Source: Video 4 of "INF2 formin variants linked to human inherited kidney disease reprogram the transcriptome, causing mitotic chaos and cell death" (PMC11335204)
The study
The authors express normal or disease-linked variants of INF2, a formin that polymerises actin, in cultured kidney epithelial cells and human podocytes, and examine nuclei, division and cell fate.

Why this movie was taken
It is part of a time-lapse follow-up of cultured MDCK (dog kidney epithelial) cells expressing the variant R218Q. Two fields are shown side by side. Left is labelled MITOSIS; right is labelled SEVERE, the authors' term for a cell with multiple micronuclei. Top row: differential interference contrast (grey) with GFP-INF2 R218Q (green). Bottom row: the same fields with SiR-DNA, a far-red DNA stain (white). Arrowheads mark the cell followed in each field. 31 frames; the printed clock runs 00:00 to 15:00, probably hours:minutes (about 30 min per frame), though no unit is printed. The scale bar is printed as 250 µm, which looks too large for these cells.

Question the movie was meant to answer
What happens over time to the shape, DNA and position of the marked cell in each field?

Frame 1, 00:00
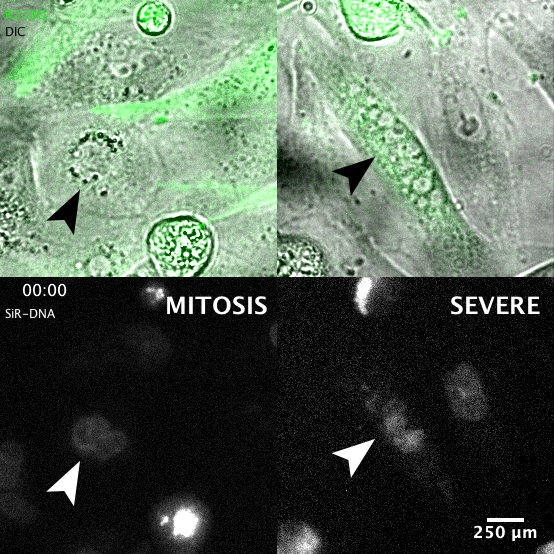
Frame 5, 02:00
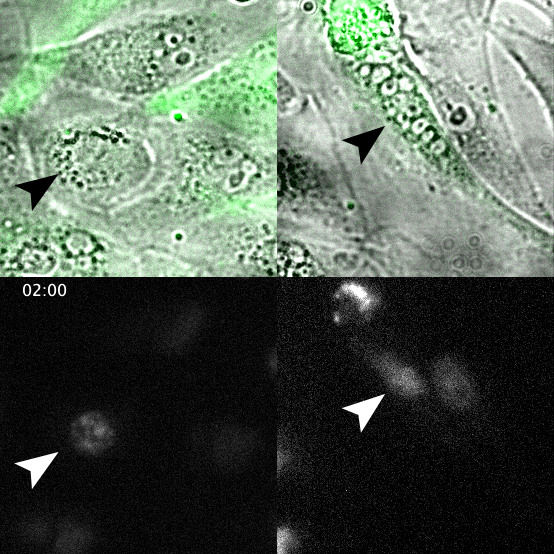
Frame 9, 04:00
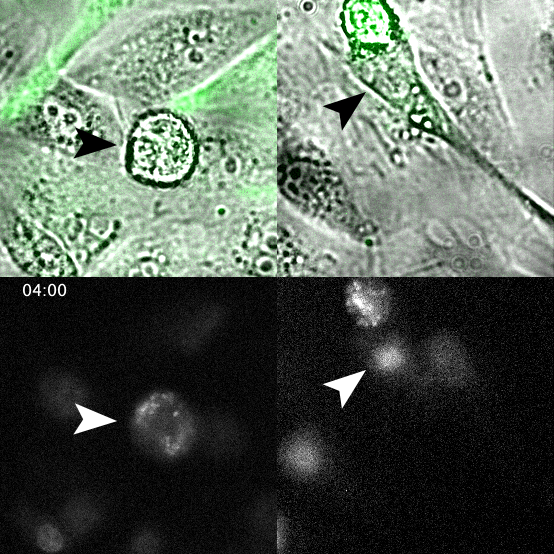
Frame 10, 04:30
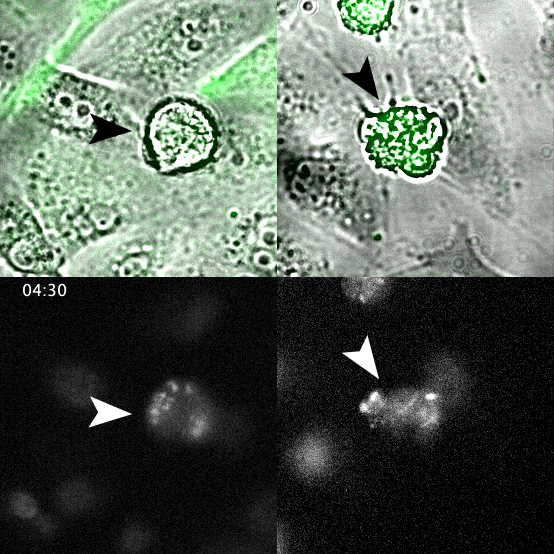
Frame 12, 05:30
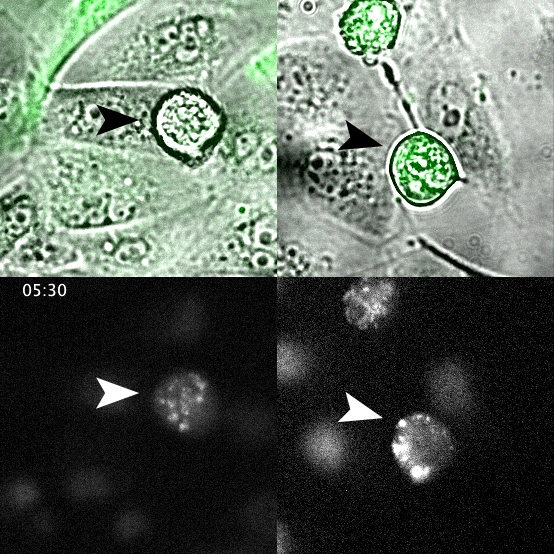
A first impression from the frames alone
Neighbour's DNA disperses from a bright mass into specks and then mottled patches, opposite to the severe cell. Frames: a very bright one-sided mass at frame 1 becomes a ring or crescent (2-6), then clumps with a transient bright bar near frame 13, specks through the sphere (15-21) and softer lobed patches (28-31). The cell remains round and GFP-positive. Inference: it may be an arrested mitotic cell that loses chromosome organisation and finally slips, re-forming many small nuclei while still round; degrading chromatin in a corpse is the main alternative.

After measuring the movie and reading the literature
A rounded neighbour cell's chromosomes slowly scatter
In one rounded cell making the disease-linked INF2 protein, the DNA goes over about 12 hours from one bright mass to many separate specks and then to softer patches, as expected of a cell stuck in division that loses control of its chromosomes, but the last change could be loss of focus and the movie does not show whether the cell leaves division or dies.

What is missing comes first. This movie has no marker of mitosis, nuclear envelope or death, and the one test of the last stage that could be run went against it.

The first reader's description holds, for one cell. The unmarked round neighbour starts with a bright bar of DNA, seen only in part because the frame edge cuts the cell. It becomes a crescent or open ring, then clumps, and by 9-10 h about twenty specks spread through the cell. DNA unevenness (CV) falls from 0.69 to about 0.4 and clipped pixels from 16% to under 1%. Blur cannot make specks from a bar.

The two dying cells go the other way. The severe cell's DNA doubles in brightness; the left mitotic cell scatters, then clumps into saturated masses. The neighbour never brightens. An arrested mitosis with scattering chromosomes is the best reading, about 75%; a corpse is about 20%. The mitosis is inferred, and its cause in this cell is untested.

From about 12 h the specks give way to softer patches. A blur of 2-2.5 pixels applied to earlier frames gives the same texture, almost the same edge width and the same frame-to-frame stability. Two things are left in favour of a real change: total signal falls by 18% and GFP rises, though defocus could dim the cell and GFP is read from a clipped overlay. Still-rounded cells in the authors' Video 1 do look like this when nuclei re-form. Slippage is possible, about 33%, not shown. The cell never respreads.

Most of this is expected. The paper reports scattered prometaphase chromosomes, multipolar spindles, long mitoses and micronuclei. Fig. 5I includes this cell, unmarked, at 0, 3.5, 4.5 and 7.0 h, without comment; the late softening lies outside it. The Word supplement and Fig. S4 add nothing on it. The nearest paper, PMC3149067, describes the same course in other cells: scattering, 10-25 h of persistence, then decondensation or death with hypercondensed DNA.

What could be new is small: one INF2 R218Q cell arrested for at least 11.5 h, beyond the whisker of about 470 min in Fig. 5A, perhaps ending in exit while round. The deciding test is to follow such cells for another day in z-stacks with a nuclear-import reporter and a caspase sensor: import into many small nuclei means slippage; caspase signal or loss of GFP means death.

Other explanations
1. Corpse with degrading chromatin, 20% for the whole movie (early death, or death near f25 after mitosis). For: rounded throughout, never respreads; the severe cell also shows a one-sided bright DNA mass after collapse (f12-17). Against: no brightening or coalescence, GFP retained and finally rising, only small surface blebs (f8, f12-15), sharp specks. No caspase or permeability test exists in the movie.
2. Focus change: about 3% for the dispersal, since blur cannot turn a bar into about 20 sharp specks; about 45% for the final softening (matched in texture and correlation, and nearly in edge width). Against it: the integrated signal falls and the brightfield rim does not degrade.
3. Rotation of an intact plate or ring: plausible for the f1-5 shape changes, but cannot give specks throughout the sphere at f19-21.
4. Bleaching or display scaling: rejected, since both dying cells brighten on the same clock.

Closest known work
Nearest opened: PMC3149067. Extended metaphase arrest in HeLa/RPE1 leads to chromosome scattering; scattered cells persist 10-25 h, then exit by decondensation or die with hypercondensed masses. Same sequence, duration and pair of fates. Differs in cell type and cause, and in exit giving two or three masses. What is left as new is only the setting: one cell with pathogenic INF2.
PMC11335204 (source, opened): same variant and cells; scattered prometaphase chromosomes, long mitosis, multi-micronucleation, death. Differs: this cell is not described, and no mitosis of 11 h or more followed by softening is plotted.
Not opened (abstract openings in search results only): PMC3492190 (cohesion fatigue), PMC3006339 (slippage against death), PMC7098889 (slippage mechanism).

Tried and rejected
The rise in frame-to-frame correlation was first read as patches becoming stable; blurring the early frames gives the same rise (0.72-0.88), so it was dropped. The severe cell is a weak control for rearrangement because saturation inflates its correlation. Whole-movie integrated DNA was rejected because of cropping; only uncropped frames are compared. Edge slope from a distance map returned no values and was replaced by radial edge widths. Absolute GFP is unreliable: overlay clipped by brightfield. Part of the left-field object list in a check is printed arrowheads and labels and was ignored. Micronuclei in f27-31 were not counted, since peaks are near the noise and blur limit.

